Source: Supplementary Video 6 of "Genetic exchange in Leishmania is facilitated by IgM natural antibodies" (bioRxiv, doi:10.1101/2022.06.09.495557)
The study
The authors ask whether components of vertebrate blood, which sand flies swallow when they feed, affect how Leishmania parasites behave and exchange genetic material, in culture and in the sand fly gut.

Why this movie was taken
It shows the standard-medium condition, for comparison with cultures given adult dog serum. Live Leishmania major metacyclic promastigotes (the flagellated form) are in culture medium with 20% fetal bovine serum and no adult serum or added antibody. It was taken 30 min after the cells were seeded, and is labelled event 1 of two. Single panel, phase contrast, greyscale, no fluorescent marker. The frame interval and real duration are not stated; the paper says only that videos were exported at 25 to 90 frames per second. Scale bar 50 µm according to the legend. Video 7 is a similar recording, described as stationary phase promastigotes; this file is identified as Video 6 from its caption.

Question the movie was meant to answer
How do the parasites move, and how are they arranged relative to one another, in this medium?

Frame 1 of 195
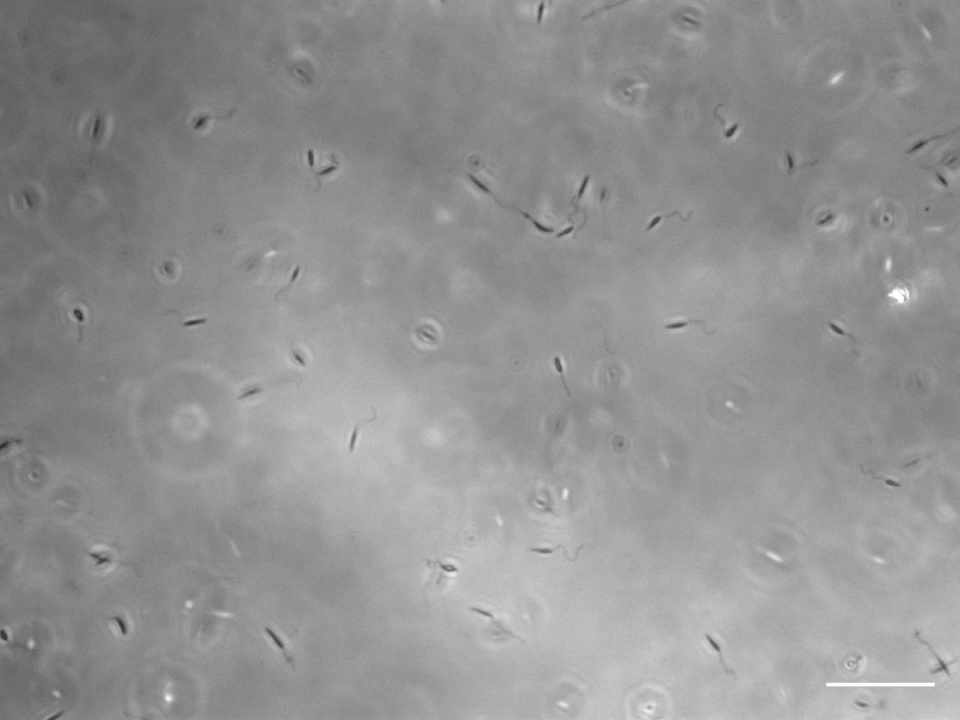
Each Leishmania major metacyclic promastigote is a free-swimming cell with a slender body and one long flagellum, whose axoneme of dynein-driven microtubules does the propulsion. In other work on Leishmania, bending waves running from flagellar tip to base pull the cell flagellum-first, while occasional base-to-tip strokes turn it. Metacyclics are the non-dividing, infective stage, adapted for transmission by the sand fly. The experiment asks whether blood components change how such cells swim and associate. Adult serum could, for instance, carry antibodies that bridge neighbouring surfaces. This culture has only fetal bovine serum, so it shows the parasites' behaviour without those factors.

Thirty minutes after seeding, the population is mostly dispersed: bodies roughly 10 µm long lie singly, pointing in many directions, with no large clump or shared orientation. Many flagella are curved or wavy, as expected of beating, though one frame cannot establish motion. Blurred, ringed cells lie above or below the focal plane, so the parasites occupy a depth of fluid rather than a single layer. A few sit close together, notably a chain of about four near the upper centre and a crossed pair at the lower right. These could be attached, recently divided if some cells are not fully metacyclic, or merely overlapping; whether they separate will help decide.

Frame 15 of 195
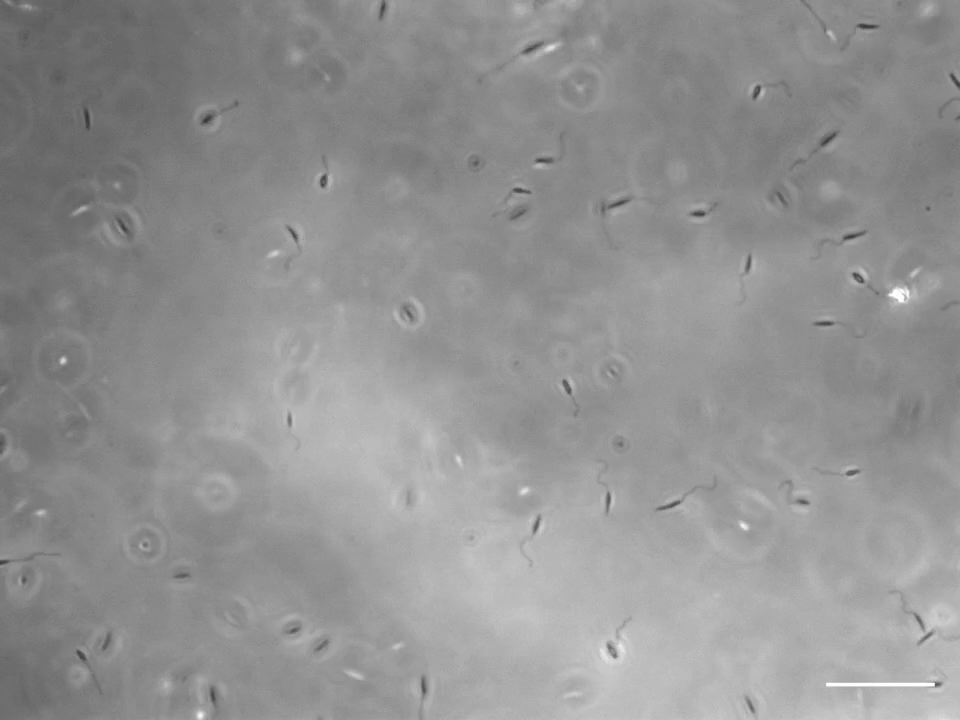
The parasites are swimming independently, and their close contacts do not last. The chain of four near the upper centre first shuffles into two crossing pairs, whose members turn, slide over one another and end up facing different ways; only two still lie within about 12 µm, in different focus. A tight cluster at the lower left resolves into two cells that lie side by side before one tilts end-on and they part. At the lower right, one member of the crossed pair swims out of view within a few frames, and a second parasite then comes in, flagellum first, crosses the one left behind and lies against it. That close pair is therefore a new encounter. Such easy release argues for chance meetings or overlap at different depths rather than durable adhesion.

One cell right of centre travels about 70 µm on a nearly straight path with its flagellum leading, consistent with the pulling, tip-to-base beat known in Leishmania; the wave's direction is not resolved here. Neighbours head in other directions, so bulk flow alone cannot explain this. Others barely advance: an upper-left cell stays almost in place, perhaps held at a surface or beating ineffectively. Cells also leave and enter focus, probably by swimming up and down.

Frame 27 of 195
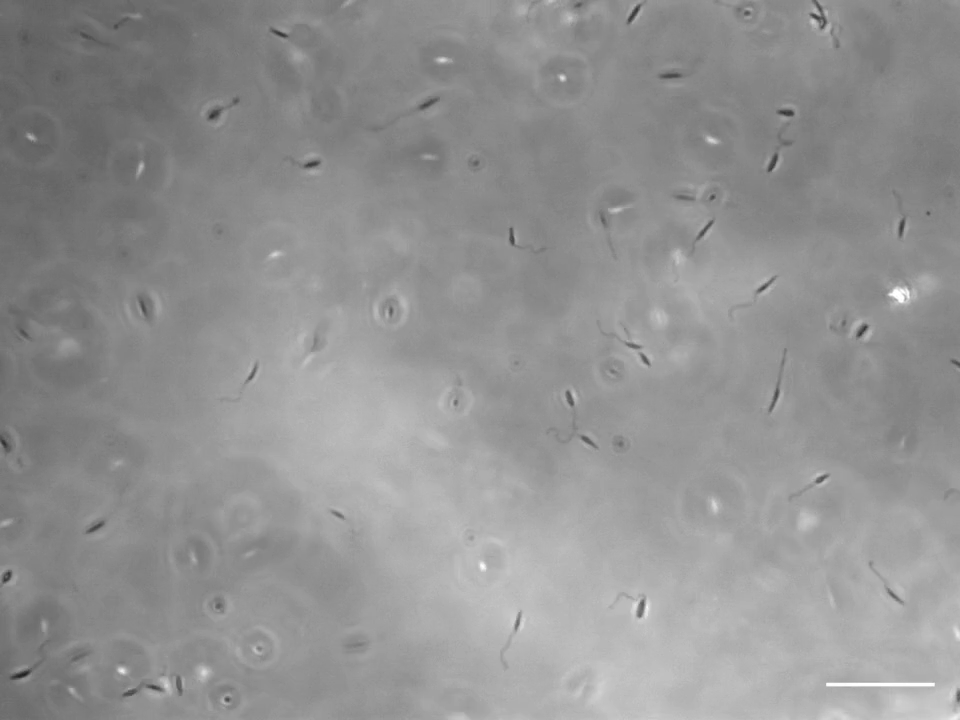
Individual flagellar propulsion still governs this population, and crossing paths produce contacts rather than lasting groups. Right of centre, one promastigote covers roughly 95 µm on a nearly straight course, flagellum first. Early on it crosses another swimmer, and each continues in its own direction, so touching or overlapping does not bind them. A third parasite, also flagellum first, bends its path through a broad turn, probably through an asymmetric beat or rotation of the body. It ends beside the first cell, but as the two arrived from different directions, this pair is a new encounter, not a recent division.

Just left of them, a slower swimmer approaches a nearly stationary cell and their flagella overlap for several frames. Flagellar contact, snagging or simple overlap in depth are all possible; whether they part is the test. The row of cells that lines up to their upper right has already loosened. The stationary upper-left parasite has hardly moved while others pass, consistent with surface attachment or weak beating.

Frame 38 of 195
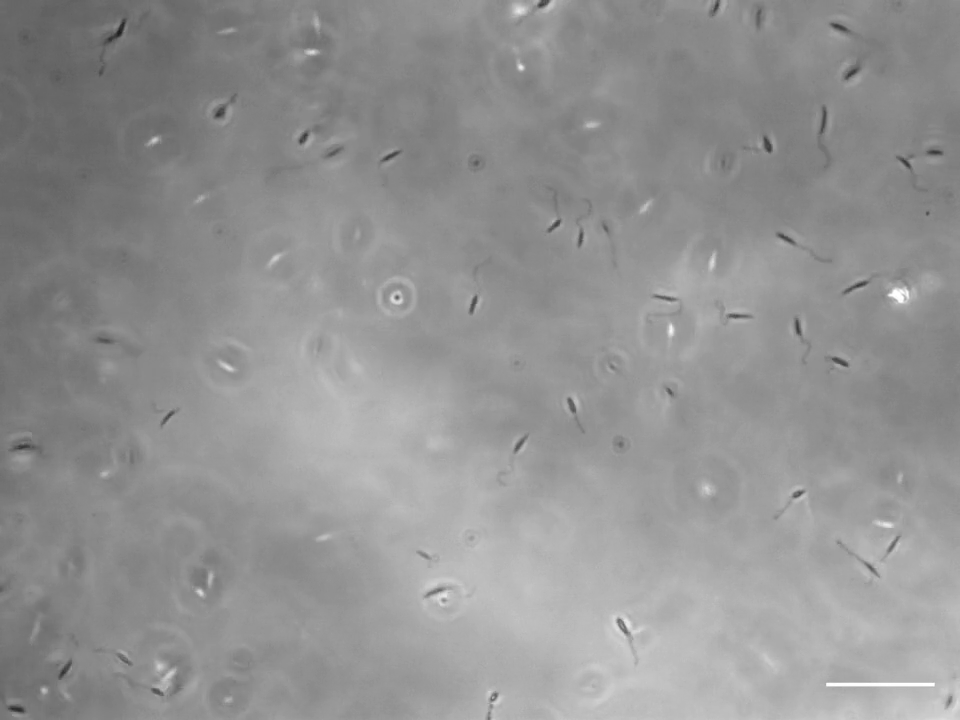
The parasites still swim independently, and the earlier flagellar overlap has resolved: the slower cell near the centre pulls away, flagellum first, by about 30 µm, while its partner hardly moves. That clean release favours overlap or weak contact over lasting adhesion. The neighbouring pair also opens, as one member follows a curved path up and away, again flagellum first.

A parasite at mid-left shows how these cells change course. It advances about 40 µm behind its wavy flagellum, then almost stops as its body swings steeply and reorients. This resembles the known switch from a tip-to-base pulling wave to an asymmetric base-to-tip stroke, but the wave direction is not resolved here, and rolling of the body could contribute.

New encounters replace old ones: at the lower right, a swimmer arrives beside a slower cell. The upper-left parasite stays put, so surface attachment or ineffective beating remains possible. No growing cluster forms.

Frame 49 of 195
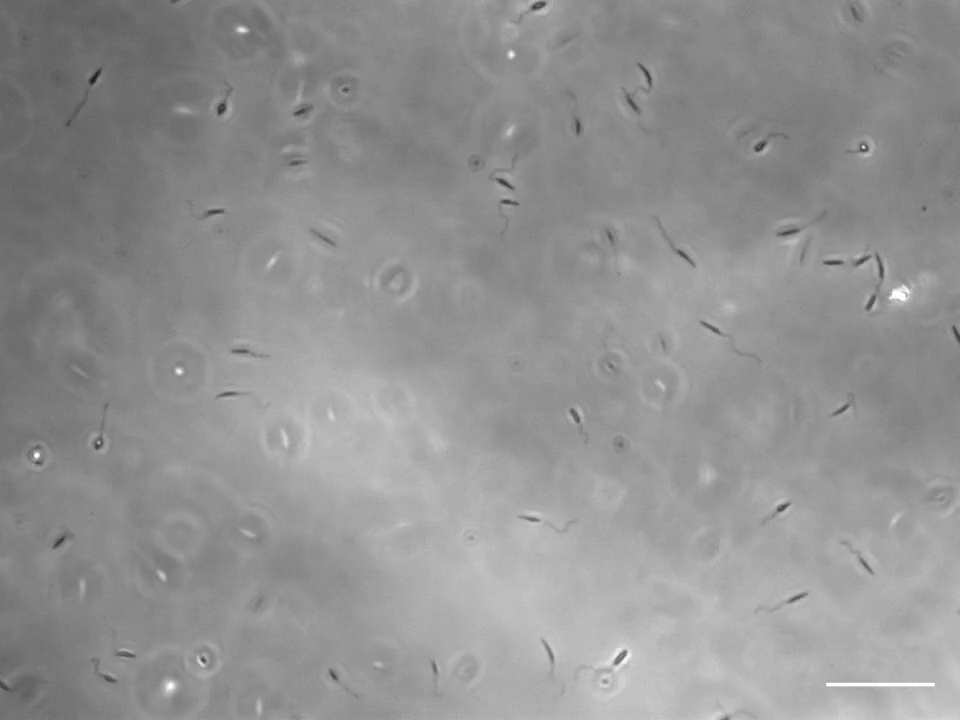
Swimming parasites still pass without binding, but four have now converged beside the stationary refractile object at right. One lingers there from the start, its flagellum reaching toward the object; a second comes in flagellum first from the left, a third turns and swims up from below, and a fourth descends from above. Their bodies end within about 30 µm of one another, some nearly touching. Separate arrivals argue against recent division. The object may be debris that snags flagella, or the parasites may hold one another; attraction is only a guess, and chance crossing at different depths remains possible. Staying together would favour attachment.

Elsewhere, release still predominates. The two parasites just left of this group reorient, then pass each other in opposite directions, each led by its flagellum. At the lower right, a close pair meets in a V before one swims off, leaving them roughly 35 µm apart. The upper-left cell still shifts its flagellum while gaining only about 2 µm, so it is not simply immotile.

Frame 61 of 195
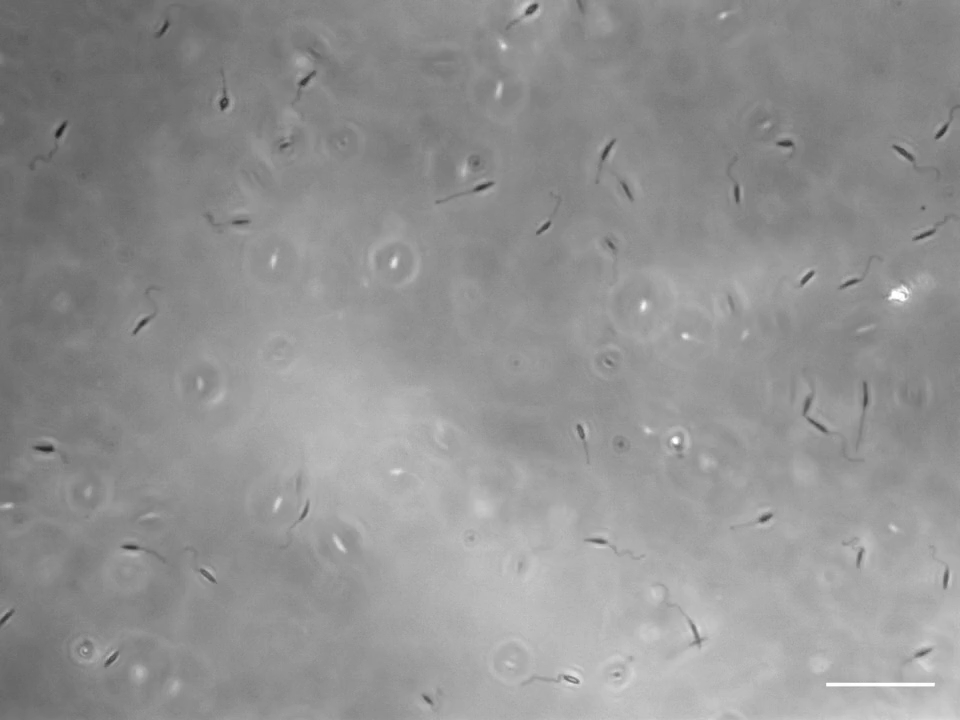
The gathering beside the refractile object was transient, so neither the object nor the parasites' surfaces hold these cells durably. One member leaves downward, flagellum first, covering about 50 µm, and another passes above the object and travels away beyond it. A third lingers beside the object, then swims off to the opposite side by about 35 µm. The fourth probably departs up and away, but overlapping bodies make its identity uncertain. Dispersal in different directions fits active propulsion rather than flow, and it weakens snagging or attraction as explanations.

The departing third parasite then meets one swimming up from below, its flagellum leading; their bodies come close, yet within a few frames they are about 20 µm apart. New contacts form at the same time: two swimmers heading in opposite directions lie almost body to body below the object, and another pair crosses near the bottom. Both pairs arrived separately, so recent division is unlikely, but whether they release is still open. The upper-left cell creeps about 4 µm and has drifted some 15 µm since frame 1 behind its slowly swinging flagellum, so it is a very slow swimmer rather than a fixed one.

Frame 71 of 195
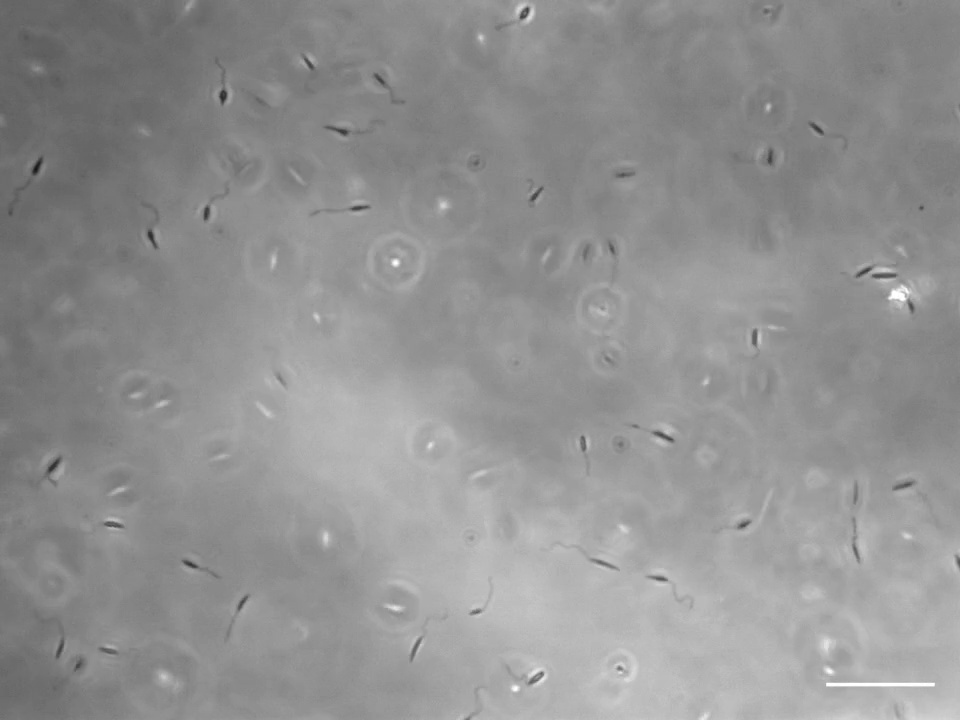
Head-on encounters now show most clearly that these parasites can touch or overlap without binding. At lower right, two promastigotes approach flagellum first, their flagella overlap, and their bodies slide past each other antiparallel. Each keeps its course, and they end about 25 µm apart after travelling roughly 30 and 50 µm. Flagella and bodies therefore show no sign of lasting adhesion, although the cells could have passed at slightly different depths.

The two contacts left open earlier also release. Below the refractile object, one antiparallel partner swims up toward the object. The other then crosses a downward swimmer in a V, and they separate by about 20 µm. That downward swimmer now faces a slower cell, their flagella lined up and overlapping, and whether they part is the next test.

Three parasites again lie beside the object, two nearly parallel, having apparently arrived from different directions. This repeat keeps a weak local attraction or transient trapping possible, but chance remains sufficient. The upper-left cell still beats its flagellum yet gains only 2 to 3 µm.

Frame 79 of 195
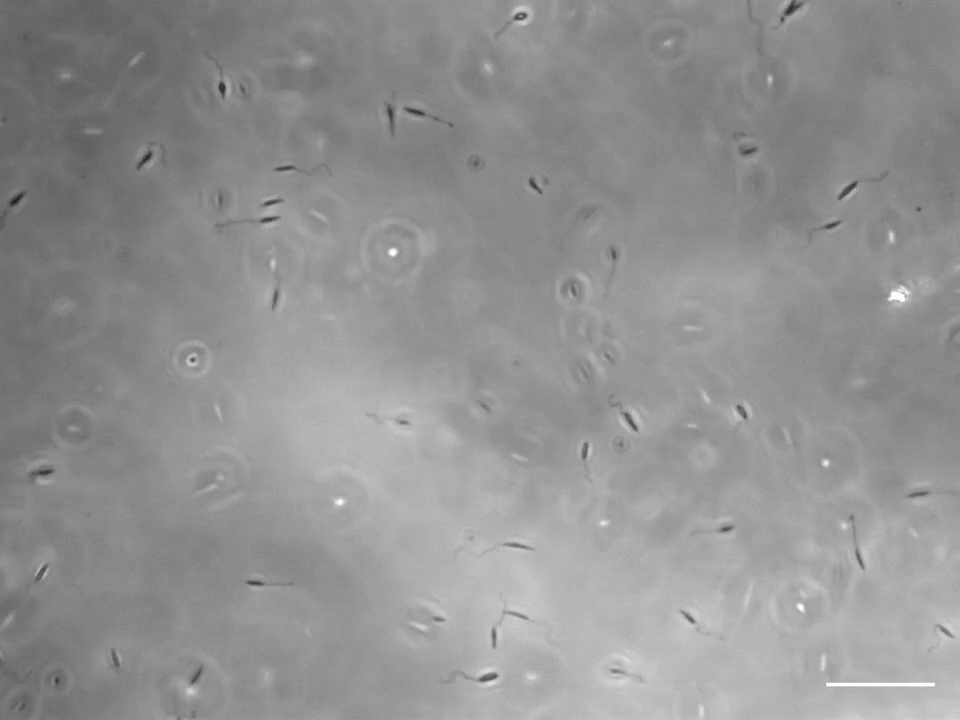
The test pair below the refractile object does not stay as it was: the downward swimmer slides alongside the slower cell, their flagella and bodies overlap, and then only one parasite remains sharp, its flagellum extended. A blurred body emerges just below and behind it, so the other has probably released and swum out of focus. The group beside the object also disperses, which weakens the case for trapping or attraction there.

Near the bottom, a promastigote swimming upward, flagellum first, crosses a slower cell that is itself moving sideways by about 20 µm behind its flagellum, and leaves it behind, covering about 40 µm. Its flagellum now overlaps another swimmer; whether they part is unresolved. Two parasites near the upper centre likewise meet after separate approaches and remain close.

The cell to the right of the test pair swings its body repeatedly but gains little ground, its flagellum staying on the same side. That fits asymmetric beating or body rolling, and shows how an active flagellum can reorient a parasite without much travel. The upper-left cell keeps creeping behind its flagellum, about 4 µm here, so it is slow rather than fixed.

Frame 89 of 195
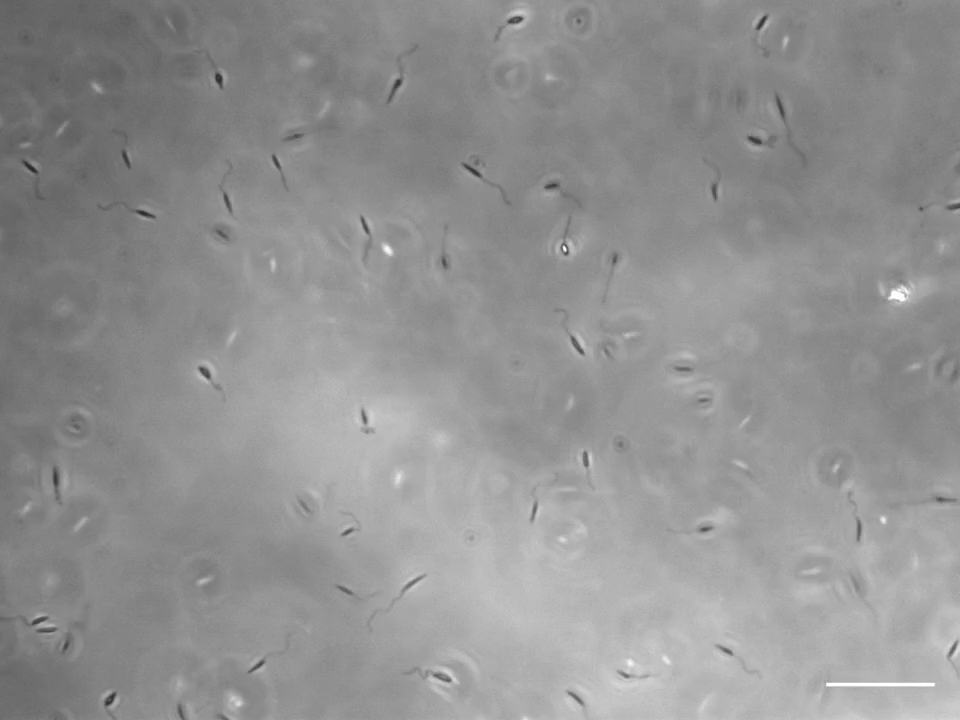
The parasites still swim under their own power, and the contacts left open now release. Near the bottom, the overlapping pair separates to about 90 µm, one swimming up and the other down, each led by its flagellum. The upper-centre pair also parts as one member pulls away flagellum first, leaving them about 50 µm apart. An upper-left pair crosses in an X, then begins to separate. Such releases argue against durable adhesion in this medium.

At the former test site, a slightly defocused parasite crosses the remaining sharp cell and emerges beyond it, so some apparent contacts are probably passes at different depths.

The cell to its right alternates between end-on and side-on views while moving only about 17 µm. It is tumbling in three dimensions, probably through asymmetric beating; the waveform is unresolved.

Two swimmers now approach head-on left of the bottom centre, and three bodies lie close at lower left; whether these part is open. The earlier upper-left cell remains almost in place.

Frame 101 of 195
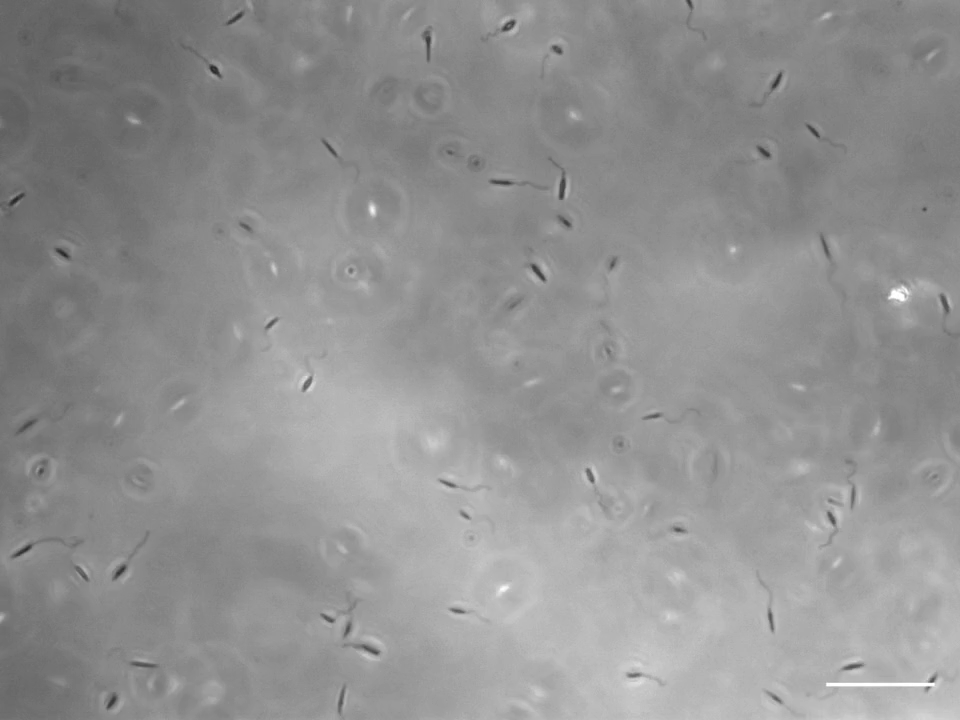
The parasites keep breaking contact under their own propulsion, and the head-on pair left of the bottom centre shows it again: their flagella and bodies cross, then one swims on and the other turns downward, ending roughly 65 µm apart. Below and right of the centre, a promastigote swimming flagellum first sweeps its flagellum and body past the rear end of a slow neighbour and leaves it behind, covering about 70 µm. The neighbour only creeps on along its own heading and is not dragged, so any adhesion must be weaker than flagellar thrust, unless the cells pass at different depths. The lower-left trio also loosens, though individual identities are uncertain.

Two new groups of three form. One, near the crossing site, assembles with flagella converging after separate approaches. The other, at lower right, includes a parasite that comes into focus end-on and then tilts side-on, a reminder that these cells swim and turn in three dimensions. Whether flagella are entangled or merely overlapping is unresolved; dispersal would favour chance crowding. The upper-left cell creeps on another 5 µm, flagellum first.

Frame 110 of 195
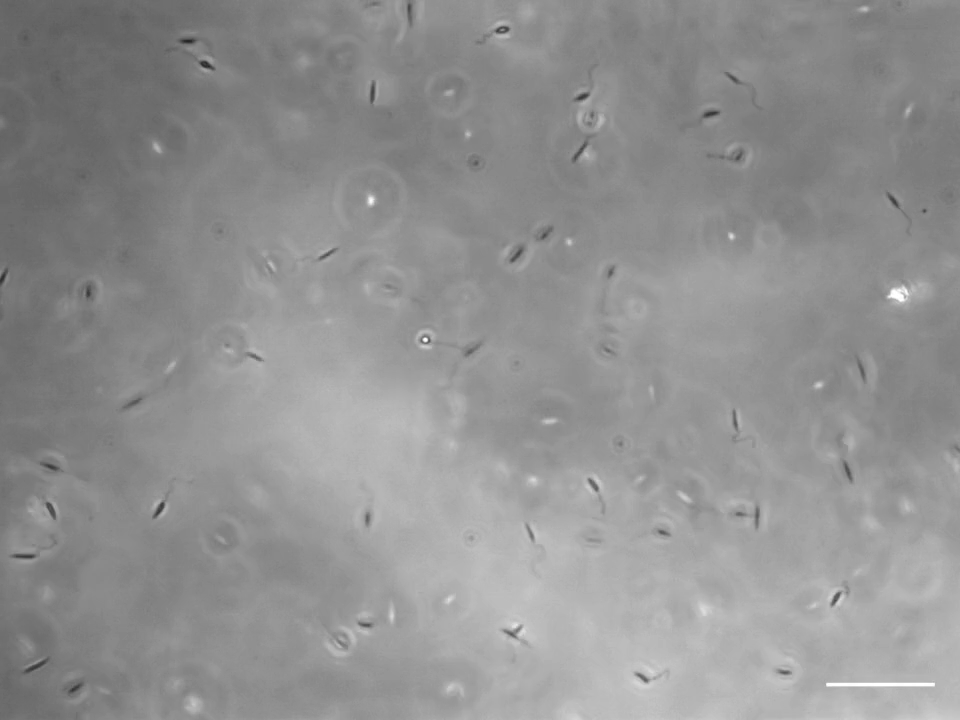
Both groups of three are breaking up under the parasites' own propulsion, which supports chance crowding over entanglement. At lower right, one promastigote swims down about 37 µm, flagellum first, then swings round until its flagellum points up. A second travels about 43 µm leftward and a third drifts up only about 11 µm. Three directions from one meeting point cannot be bulk flow. In the group left of the bottom centre, one member leaves upward by about 50 µm; the other two change places but remain within 15 µm, so their release is unproven.

The departing leftward swimmer soon crosses another parasite coming up from below. Each keeps its course at right angles, and they still overlap in a T, probably at slightly different depths.

New encounters form as others end: an X-shaped pair near the bottom centre, a loose column of three near the upper centre, and a swimmer arriving flagellum first beside the slowly creeping upper-left cell. Whether these part is open.

